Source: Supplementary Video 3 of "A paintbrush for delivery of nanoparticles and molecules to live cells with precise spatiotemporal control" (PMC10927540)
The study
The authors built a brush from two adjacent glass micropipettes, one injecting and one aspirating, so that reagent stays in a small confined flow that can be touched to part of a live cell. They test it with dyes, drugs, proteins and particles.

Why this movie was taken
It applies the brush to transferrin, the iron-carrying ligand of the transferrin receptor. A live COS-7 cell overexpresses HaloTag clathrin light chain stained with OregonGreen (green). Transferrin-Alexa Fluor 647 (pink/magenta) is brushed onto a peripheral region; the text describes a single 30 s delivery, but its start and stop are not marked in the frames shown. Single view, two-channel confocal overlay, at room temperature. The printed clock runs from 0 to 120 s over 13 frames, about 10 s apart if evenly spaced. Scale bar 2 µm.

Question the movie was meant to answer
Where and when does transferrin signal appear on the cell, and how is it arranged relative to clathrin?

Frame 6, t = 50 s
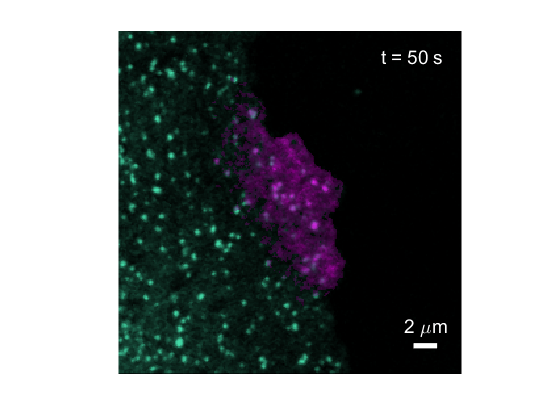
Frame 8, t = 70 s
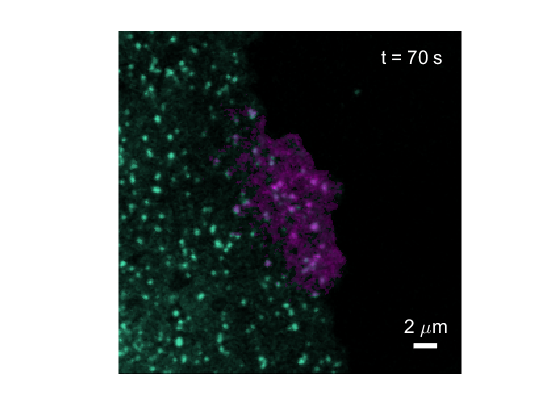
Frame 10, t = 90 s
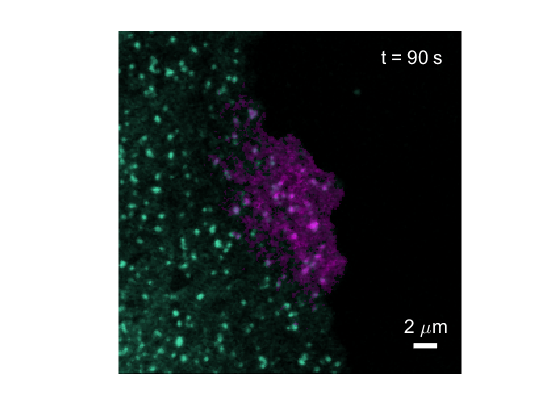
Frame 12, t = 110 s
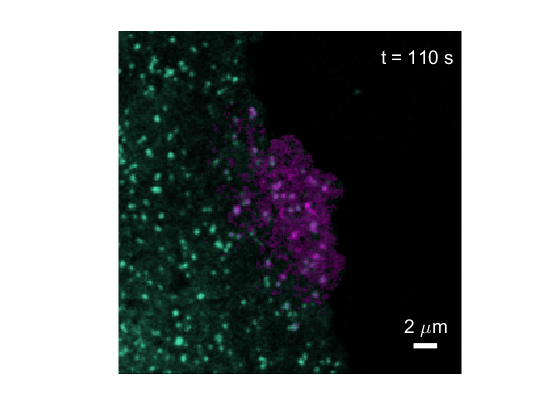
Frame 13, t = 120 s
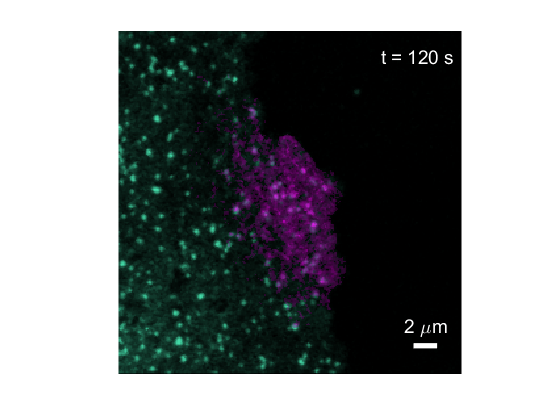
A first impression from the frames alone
Coats outside the brushed patch gain transferrin after free ligand has gone. Seen: the inner-border punctum gains transferrin while its clathrin stays constant and the membrane around it thins to specks. Coats past the patch's end become labelled between 70 and 90 s and are clearer by 110-120 s. The fluid beyond the margin is dark from 30 s on, so redelivery has no support. Established: transferrin receptors diffuse in the plane of the membrane and their tails bind AP2 at coats. Inference: lasting coats outside the patch act as sinks that catch receptors labelled elsewhere. If so, a local pulse can measure receptor diffusion and capture together on one living cell. Alternatives are small inbound endosomes beside coats, or residual ligand creeping under the cell.

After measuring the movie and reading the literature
A few coats outside the patch light later
On one cell dabbed at its edge with fluorescent transferrin, 6 of 42 clathrin spots just outside the dabbed patch that were unlabelled once the free dye had gone became labelled over the next 90 seconds, probably because labelled receptors drift sideways in the membrane, though the film cannot prove that they are caught there.

What cannot be tested comes first. This is one cell and one pulse, with the weakest transferrin deleted from the display. No surface strip, receptor tracking or AP2 mutant is available, so capture at the surface is inference.

The cell edge was brushed with fluorescent transferrin. From 30 s the fluid beyond the margin is nearly free of visible dye (7,474 magenta pixels at 20 s, 277 at 30 s). Of 43 tracked coats 0.5-5 µm outside the patch, one was labelled at 30 s; six of the other 42 are labelled in at least two of the last four frames. Four of those six are sustained late and two intermittent. None of 37 coats at 5-10 µm is labelled. The clearest case, 0.6 µm out, climbs from nothing at 30 s to 99-125 units at 110-120 s, and still climbs when divided by patch brightness.

Coat positions fixed before labelling carry more transferrin late than random positions at the same distance (8.6 vs 3.6 units, p=0.001, n=41). Several results cut the other way. Nearby coats were already enriched at 30-40 s. At 1-2 µm there is no excess at 70-80 s. In the ring touching the patch the one or two coats are unlabelled in four late frames where membrane is labelled. Twelve comparisons were made without correction. More than half of the outside specks are off clathrin.

The first reader's description therefore needs narrowing. Membrane outside the patch also gains visible label, one of the coats past the patch's end lights only briefly, and clathrin is not constant at every coat.

Sideways movement of labelled receptors with some enrichment at existing coats is the simplest account, at about 60%. Diffusion at plausible rates reaches these distances, but no single rate fits. Inside the patch coats exceed membrane only 1.17-1.55-fold, and with a display cut such modest enrichment would make coats light first. Stronger accumulation rests mainly on one coat. Small endosomes and unseen residual ligand remain open.

The paper says receptors sit in coats or are shuttled to them, and that membrane outside the target stays unlabelled. The figures I opened, Fig. 4 and Supplementary Figs 21-22, show only the patch. Diffusion to existing pits is known for dengue particles, and spread with clathrin-linked retention for vesicle proteins. What is left is a small unreported detail, real for a few coats, with its mechanism untested.

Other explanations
1. Endosomes or mobile transferrin spots beside coats (about 20%). For: about 25 of 45 outside detections are off clathrin; some labels flicker; 10 s sampling. Against: (210,236) is fixed and rises gradually; coat positions are enriched over matched positions. Not excluded.

2. Residual ligand below the display cut, under the cell or leaking from the brush, binding receptors already in coats (about 15%). For: weak fluid signal is invisible; coats at 0.4-1 µm were already enriched at 30-40 s. Against: no fluid signal above the cut, delay with distance. Not excluded.

3. Threshold plus focus or gain flicker alone (about 5%). For: hard cut near 47; frames 7, 10 and 13 are brighter, so single-frame appearances at 60, 90 and 120 s are suspect. Against: (210,236) still rises after dividing by patch brightness. The threshold does contribute under every account, because it makes modestly enriched coats light first.

4. Bleed-through of clathrin: excluded. No magenta in the cell in frame 1 and none on 37 coats beyond 5 µm.

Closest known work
Nearest opened: PMC2592694. Dengue particles diffuse along the surface and join pre-existing clathrin-coated pits (92%; clathrin association on average 111 s after attachment). Same idea of travel then capture; differs in cargo and in having single-particle tracks, which this movie lacks.
PMC4598626 (opened): vesicle proteins spread from a local source, are confined partly by clathrin machinery and slowly recluster at the endocytic zone. Same spread-then-retention; differs in cell, cargo and perturbation tests.
PMC10927540 (source, opened): states shuttling of receptor to clathrin, inside the patch.
PMC2731173 (opened, passages): long-lived clathrin structures and transferrin uptake; no local pulse.
PMC4648588 (abstract only): EGFR aggregates in coated pits.
Two PMC ids tried from memory were not in the open collection; title searches did not return the recalled papers.
Left as new: only the unreported detail that six coats outside a locally brushed patch gained transferrin label on one cell.

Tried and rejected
Bleed-through: rejected (frame 1 and 37 distant coats). Lateral drift: rejected, at most 0.45 px. Coats walking out of the patch: start-to-finish shift is about 1 px for (210,236), (284,278), (305,287) and (326,294); (277,283) shifts about 2.5 px late and (237,237) about 2 px, so those are uncertain. Estimating D: abandoned, no single value fits censored data. Clathrin under magenta is only approximately recovered. Checks returned no output and were replaced by checks. CTxB Videos 1 and 2a cannot test this because they contain no clathrin or transferrin.

